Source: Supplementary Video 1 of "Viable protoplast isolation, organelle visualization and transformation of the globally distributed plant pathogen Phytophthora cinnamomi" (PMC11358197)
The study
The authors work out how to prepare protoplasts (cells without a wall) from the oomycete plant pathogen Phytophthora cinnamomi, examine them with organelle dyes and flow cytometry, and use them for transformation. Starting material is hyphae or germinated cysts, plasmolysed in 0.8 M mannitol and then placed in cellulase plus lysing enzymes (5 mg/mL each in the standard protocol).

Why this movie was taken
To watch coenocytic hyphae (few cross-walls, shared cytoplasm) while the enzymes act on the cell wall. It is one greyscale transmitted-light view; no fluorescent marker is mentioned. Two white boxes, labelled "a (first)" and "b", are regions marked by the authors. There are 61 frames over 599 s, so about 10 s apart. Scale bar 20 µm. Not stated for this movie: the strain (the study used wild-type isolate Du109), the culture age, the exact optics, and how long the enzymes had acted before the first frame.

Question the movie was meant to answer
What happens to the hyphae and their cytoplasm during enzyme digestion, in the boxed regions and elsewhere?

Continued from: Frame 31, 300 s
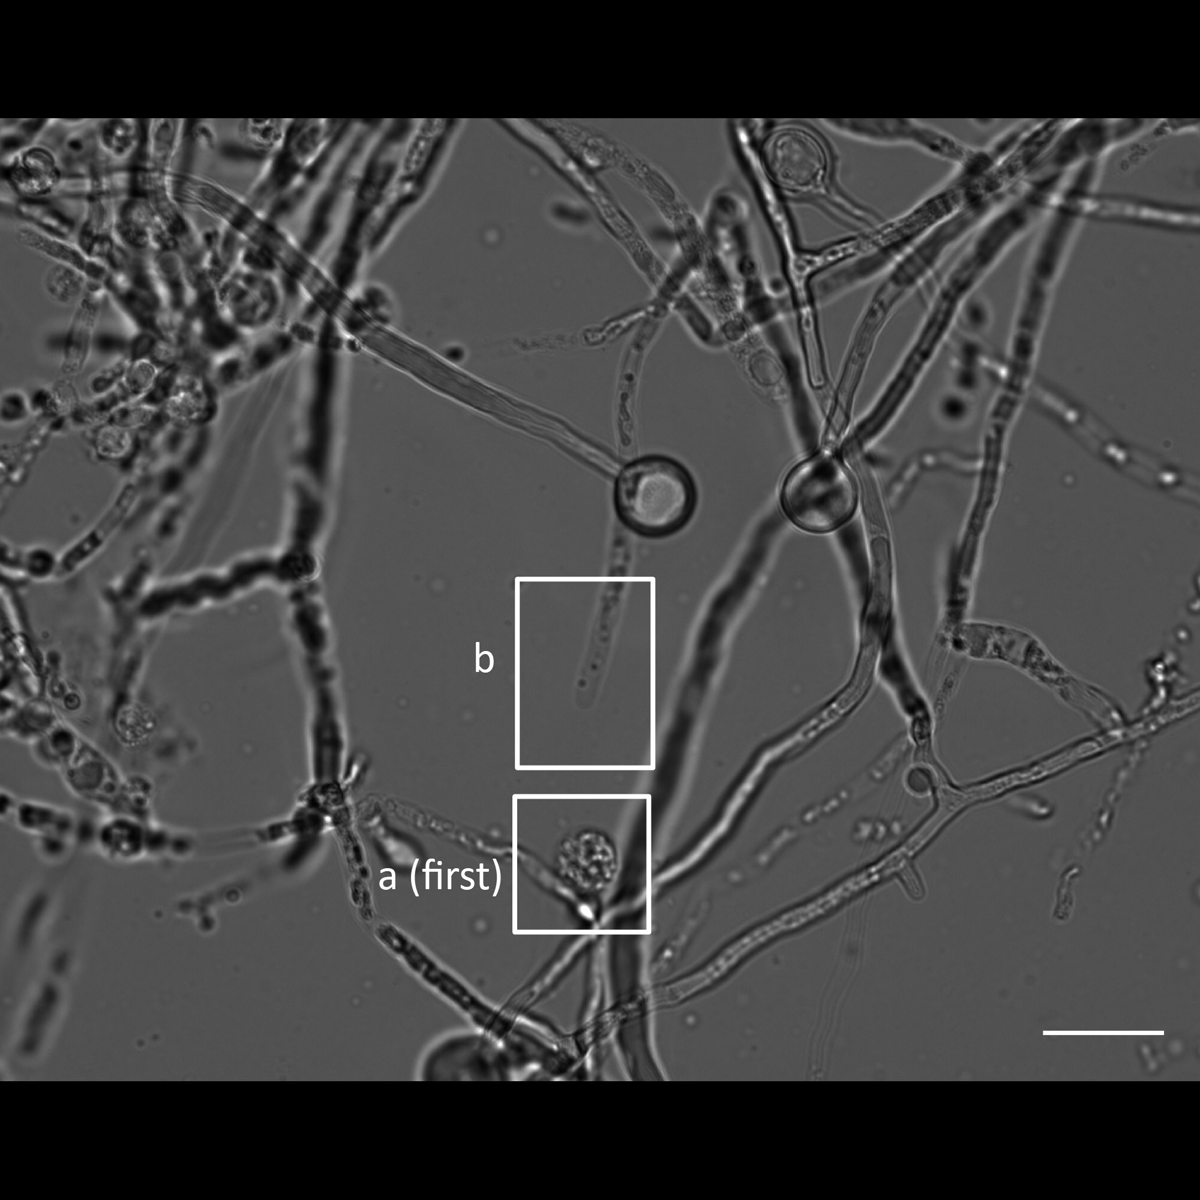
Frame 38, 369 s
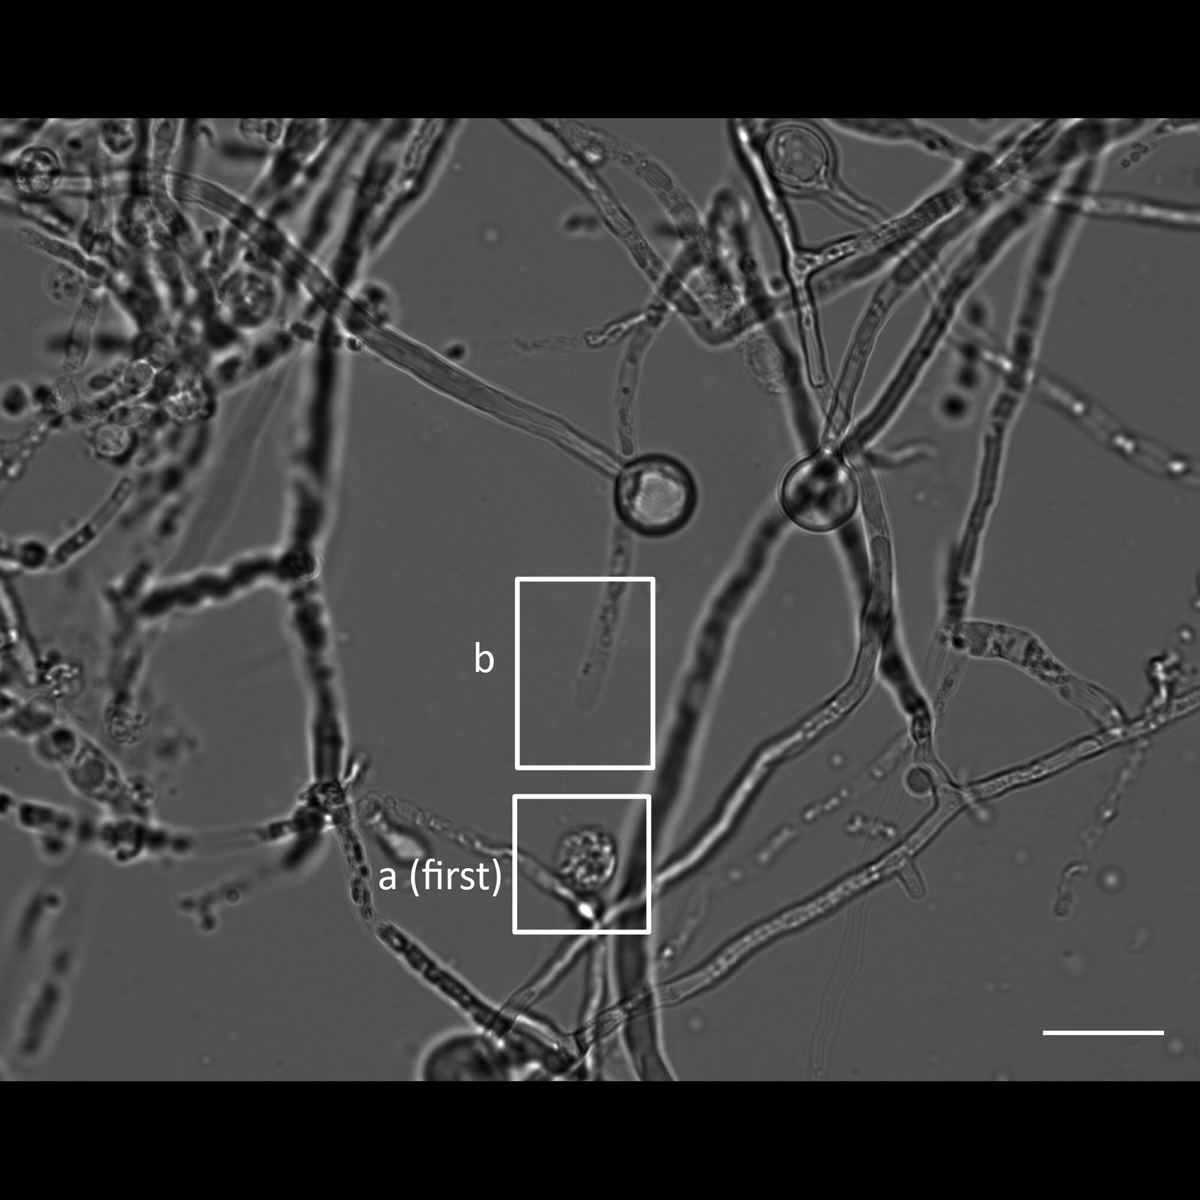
A protoplast takes shape outside the boxes. At the lower left, granular cytoplasm gathers at the hyphal end that carried the small bleb: it swells from about 319 s, forms an irregular, coarsely granular mass by 339 s and a rounded body about 6-7 µm across by 349 s. Over the same half-minute the dark strand leading to it shortens and disappears. The hypha has therefore probably emptied part of its cytoplasm through its end, with no visible spill; crowding hides the opening itself.

The column in box b is nearly stalled: the tip gains at most about 0.5 µm. A faint shoulder now shows on one flank, just behind the tip, where the wall may be yielding. The dark granules near the cap move closer to the tip around 339 s, then lie farther back by 349-369 s, so they wander locally. The inclusions above the dark-rimmed sphere, by contrast, keep advancing toward box b. Cytoplasm may thus be pressing on a column that can no longer lengthen.

In box a the protoplast keeps its size and rounded outline while its granules rearrange. The pale oval body near the end of the neighbouring hypha looks less smoothly outlined, but overlap and focus prevent calling it lysis. Loose hyphal pieces drift, probably passively.

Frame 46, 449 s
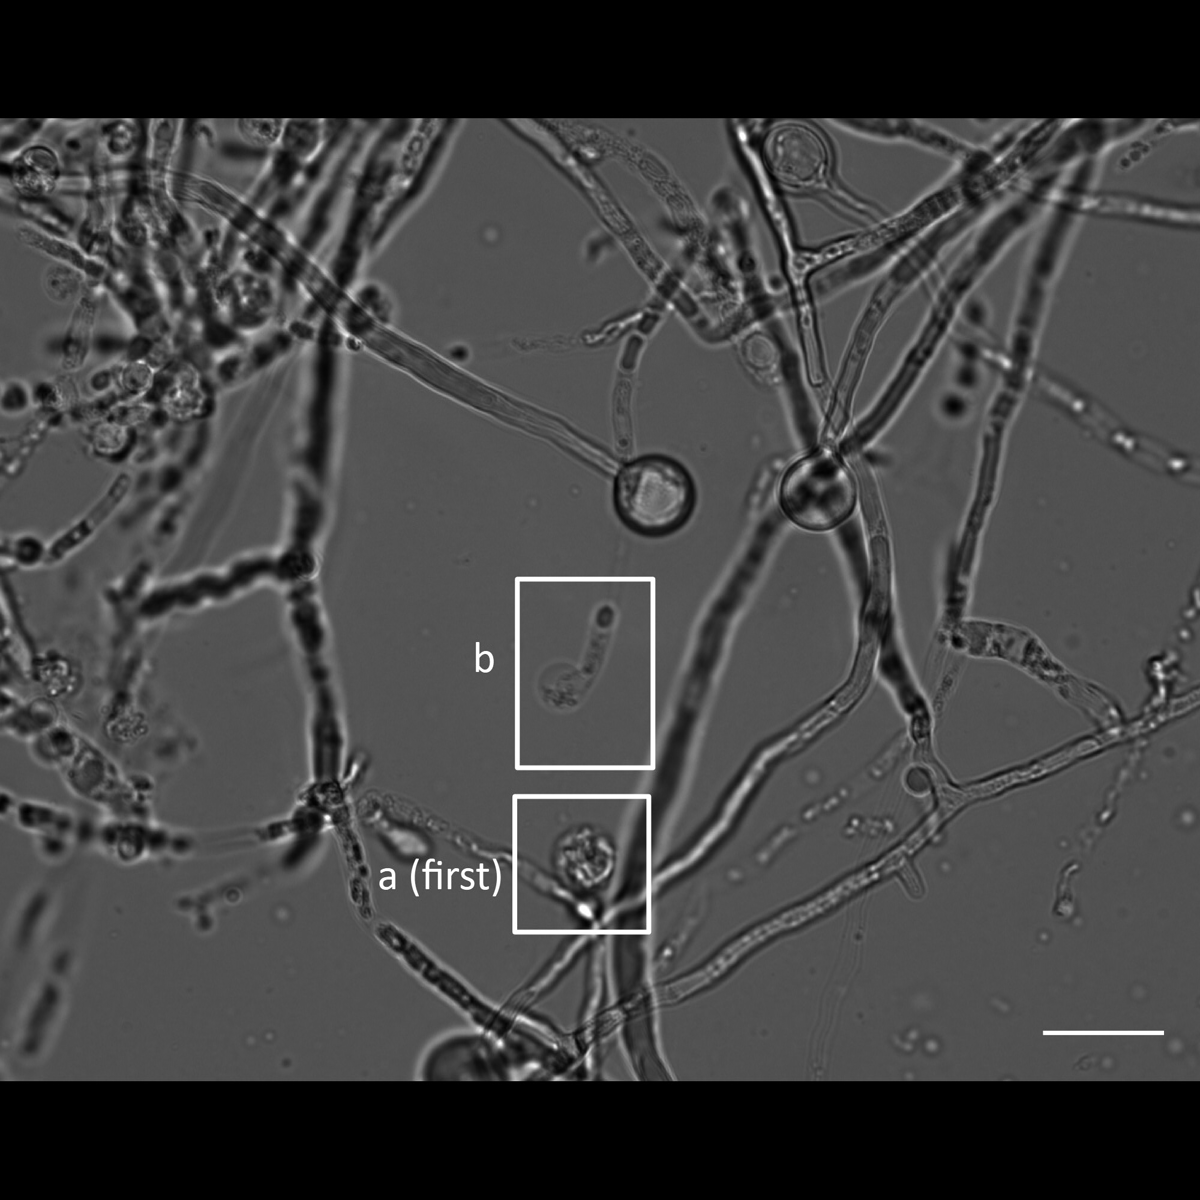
The wall confining the protoplast in box b has given way at the side, and the protoplast is escaping. The shoulder on one flank, a few micrometres behind the tip, sharpens at 389-399 s; by 409 s it has ballooned into a round, pale bulge about 7 µm across, which takes in granules and reaches about 8 µm by 449 s. No granules spill.

The rest of the hypha responds at once. Above the large dark-rimmed sphere, an inclusion that had been creeping at 2-3 µm per minute jumps about 7 µm toward box b between 399 and 419 s, then stops. At 419 s a new rear end, capped by a dark body, appears just below the sphere with nearly empty tube behind it. The cytoplasm had therefore been continuous, and it divided during release. The rear then slides about 11 µm in 30 s. Above, denser cytoplasm moves into view and halts as two segments with a clear gap.

The sudden surge suggests that pressure in the column was released when an enzyme-weakened spot opened; membrane tension can then draw the narrow column into the less curved bulge. In laser-cut fungal hyphae, too, pressure could not be ruled out as part of the drive, with the cytoskeleton a likely contributor (PMC10999429).

The protoplast in box a stays intact and similar in size, as does the new body at the lower left.

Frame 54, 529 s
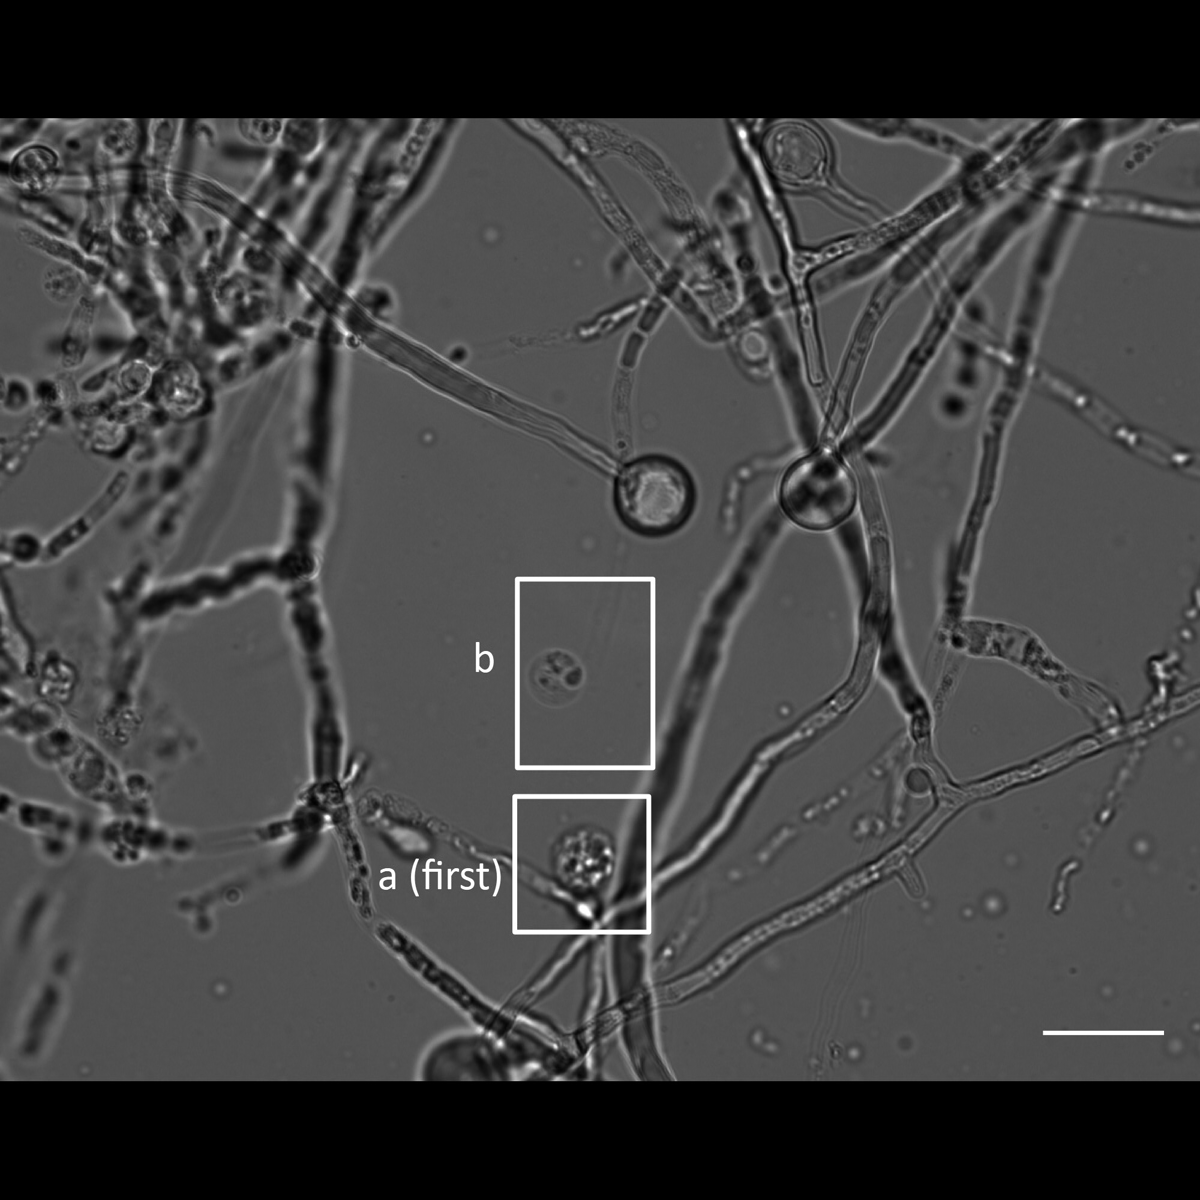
The protoplast in box b has completed its escape and rounded up into a separate sphere. At 459 s its tail still reached into the tube but was shortening; by 479 s the last roughly 10 µm had followed, leaving only faint wall outlines behind. The rear moved at about 20 µm per minute, nearly the same pace as before 449 s and more than twenty times the earlier creep of the tip, as expected once a gap lets membrane and cortical tension pull a thin tail into a rounder body. The sphere is about 9 µm across, roughly what the earlier bulge plus tail would give, so gathering of existing cytoplasm explains it without much water uptake. The dark body that trailed at the rear now sits inside. The sphere holds its size through 529 s without visible spillage, suggesting a sealed membrane near osmotic balance. Above the dark-rimmed sphere, the cytoplasm left behind stays put as separate segments.

In box a, and in the body at the lower left, the protoplasts keep their size while granules rearrange. The beaded strand now beside the right-hand large sphere is the loose piece that has drifted past behind it, so it says nothing about release. Most hyphae remain unchanged: release is still local and asynchronous.

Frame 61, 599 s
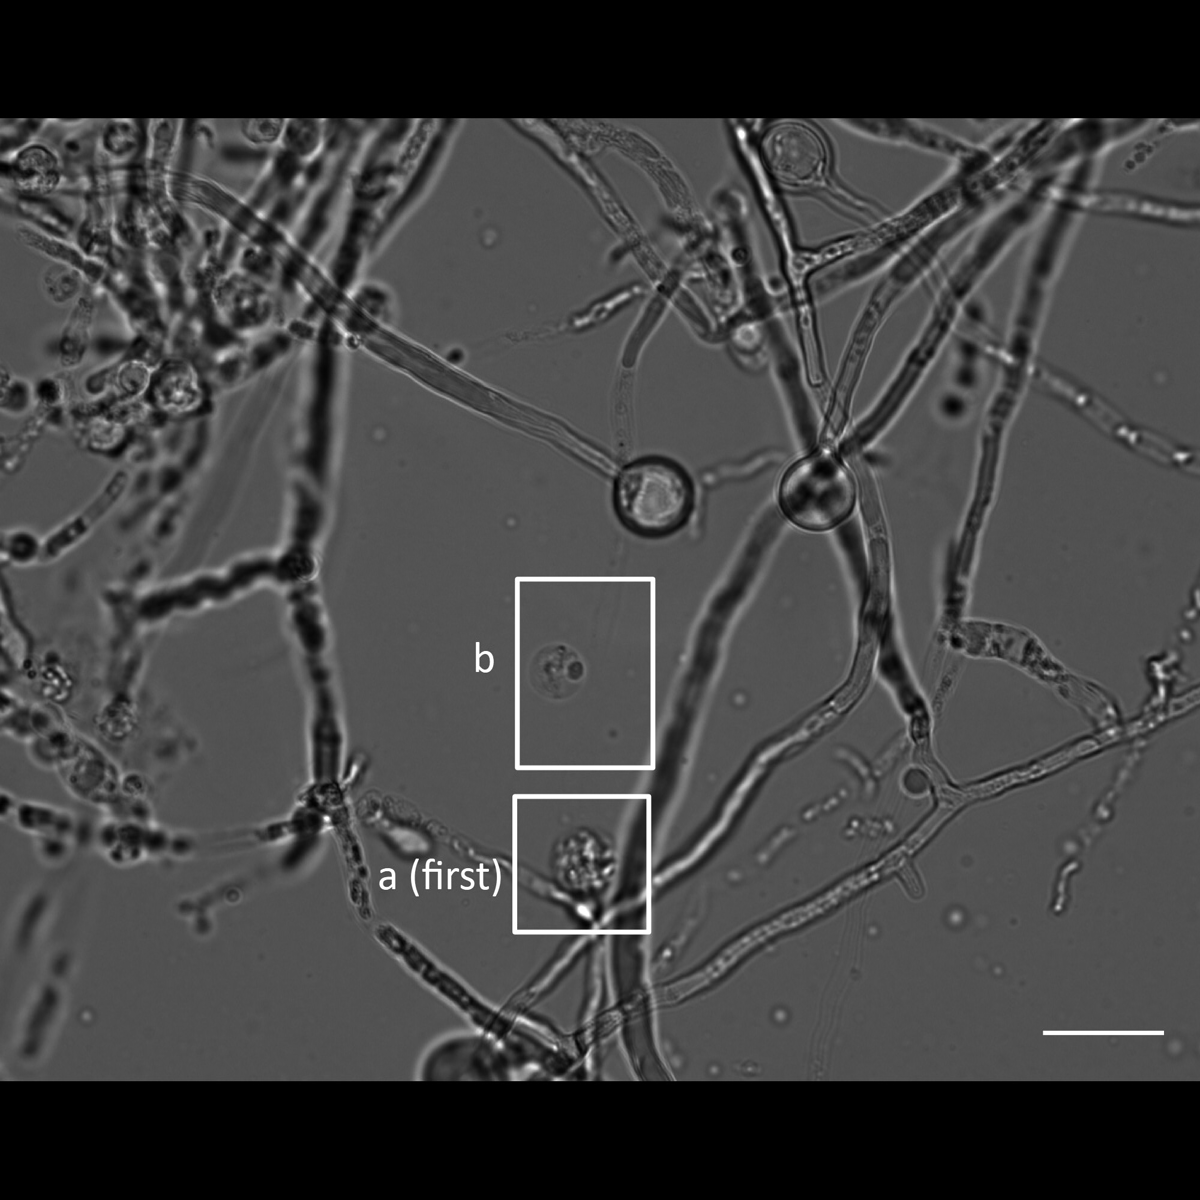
The protoplasts in both boxes remain intact after rounding up. In box b the protoplast keeps its roughly 9 µm outline and conspicuous dark body while the other granules fade or disperse, perhaps through internal movement or slight refocusing. In box a, and in the body at the lower left, granules still rearrange without clear growth. None bursts, supporting sealed membranes near osmotic balance.

Above the large dark-rimmed sphere, the two dense cytoplasmic segments rejoin. The clear gap between them persists to 579 s, is bridged with only a slight waist at 589 s, and is gone at 599 s, when one smooth column with a rounded lower end remains. Either two sealed units fused, or a thin, unresolved bridge had linked them and widened. A paler, sparsely granular stretch still lies between this column and the sphere.

The loose piece beside the right-hand large sphere drifts on and swings toward the dark-rimmed one, passively.

Most hyphae still hold their cytoplasm within their tubes. Over these 10 minutes, release is therefore local and asynchronous, probably limited by where the wall gives way.

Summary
Mannitol plasmolyses the hyphae, separating cytoplasm from wall, while enzymes weaken the wall around it. At 0 s many tubes already held beaded or retracted cytoplasm, and granular round bodies were already present.

In box a, release was under way from the start. Two arms of cytoplasm, above and below a coiled body, shortened into it and were absorbed by about 130 s, leaving one sphere. It stayed near 9-10 µm to the end while its granules kept rearranging.

In box b, a round-ended column crept about 5 µm down its tube, slowing after about 300 s, while cytoplasm farther back flowed toward it. A shoulder formed on its flank by 369-399 s and ballooned to about 7 µm by 409 s. The cytoplasm behind surged about 7 µm, then stopped as the column divided near 419 s. The lower part slid out at about 20 µm per minute and by 479 s was a sphere of about 9 µm beside a faint empty tube.

At the lower left, outside the boxes, cytoplasm gathered at a hyphal end and rounded into a body of about 6-7 µm between about 319 and 349 s.

All three bodies persisted without visible bursting. Most other hyphae kept their cytoplasm inside their tubes.

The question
The movie answers this largely. Retracted cytoplasm re-extends, leaves through a local opening as a membrane-bound unit, and rounds up. Box b shows this best: the column at 300 s, the flank shoulder at 399 s, the bulge with its tail at 449 s, the separate sphere at 599 s. Box a shows two arms gathering into a sphere beside the tube (0, 60 and 140 s), and the lower left a third, partly hidden case. The wall gap itself is never resolved, and the large spheres were present from the start, so their origin is unknown. Without an enzyme-free control the movie cannot separate digestion from osmotic effects, nor show viability.

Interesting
1. The box b protoplast left through the side, a few micrometres behind its tip, and the box a sphere sits beside the point where its two arms meet. Side walls may fail before apices, though the lower-left body formed at a hyphal end. Fairly sure for box b, less for box a. Test: stain cellulose and β-1,3-glucan during release and map gaps.

2. The box b column advanced for over six minutes before release, and the cytoplasm behind it jumped when the bulge opened. Pressure may have built up against the wall. Other Phytophthora protocols plasmolyse in 0.8 M mannitol but digest in 0.4 M (PMC8287854, PMC11952662), so water uptake is a candidate, as is cytoskeletal contraction. The movements are certain; the cause is a guess. Test: film release at several mannitol strengths, with and without latrunculin.

3. Release itself divided the column: flow was continuous until about 409 s, and a new rear end appeared at 419 s. Two dense segments left behind then became one by 599 s. Where the column breaks may set protoplast size and nuclear number, and units may rejoin. Division is fairly certain; true fusion is not, because a thin bridge could have persisted. Test: membrane and nuclear dyes, with photobleaching across apparent breaks.

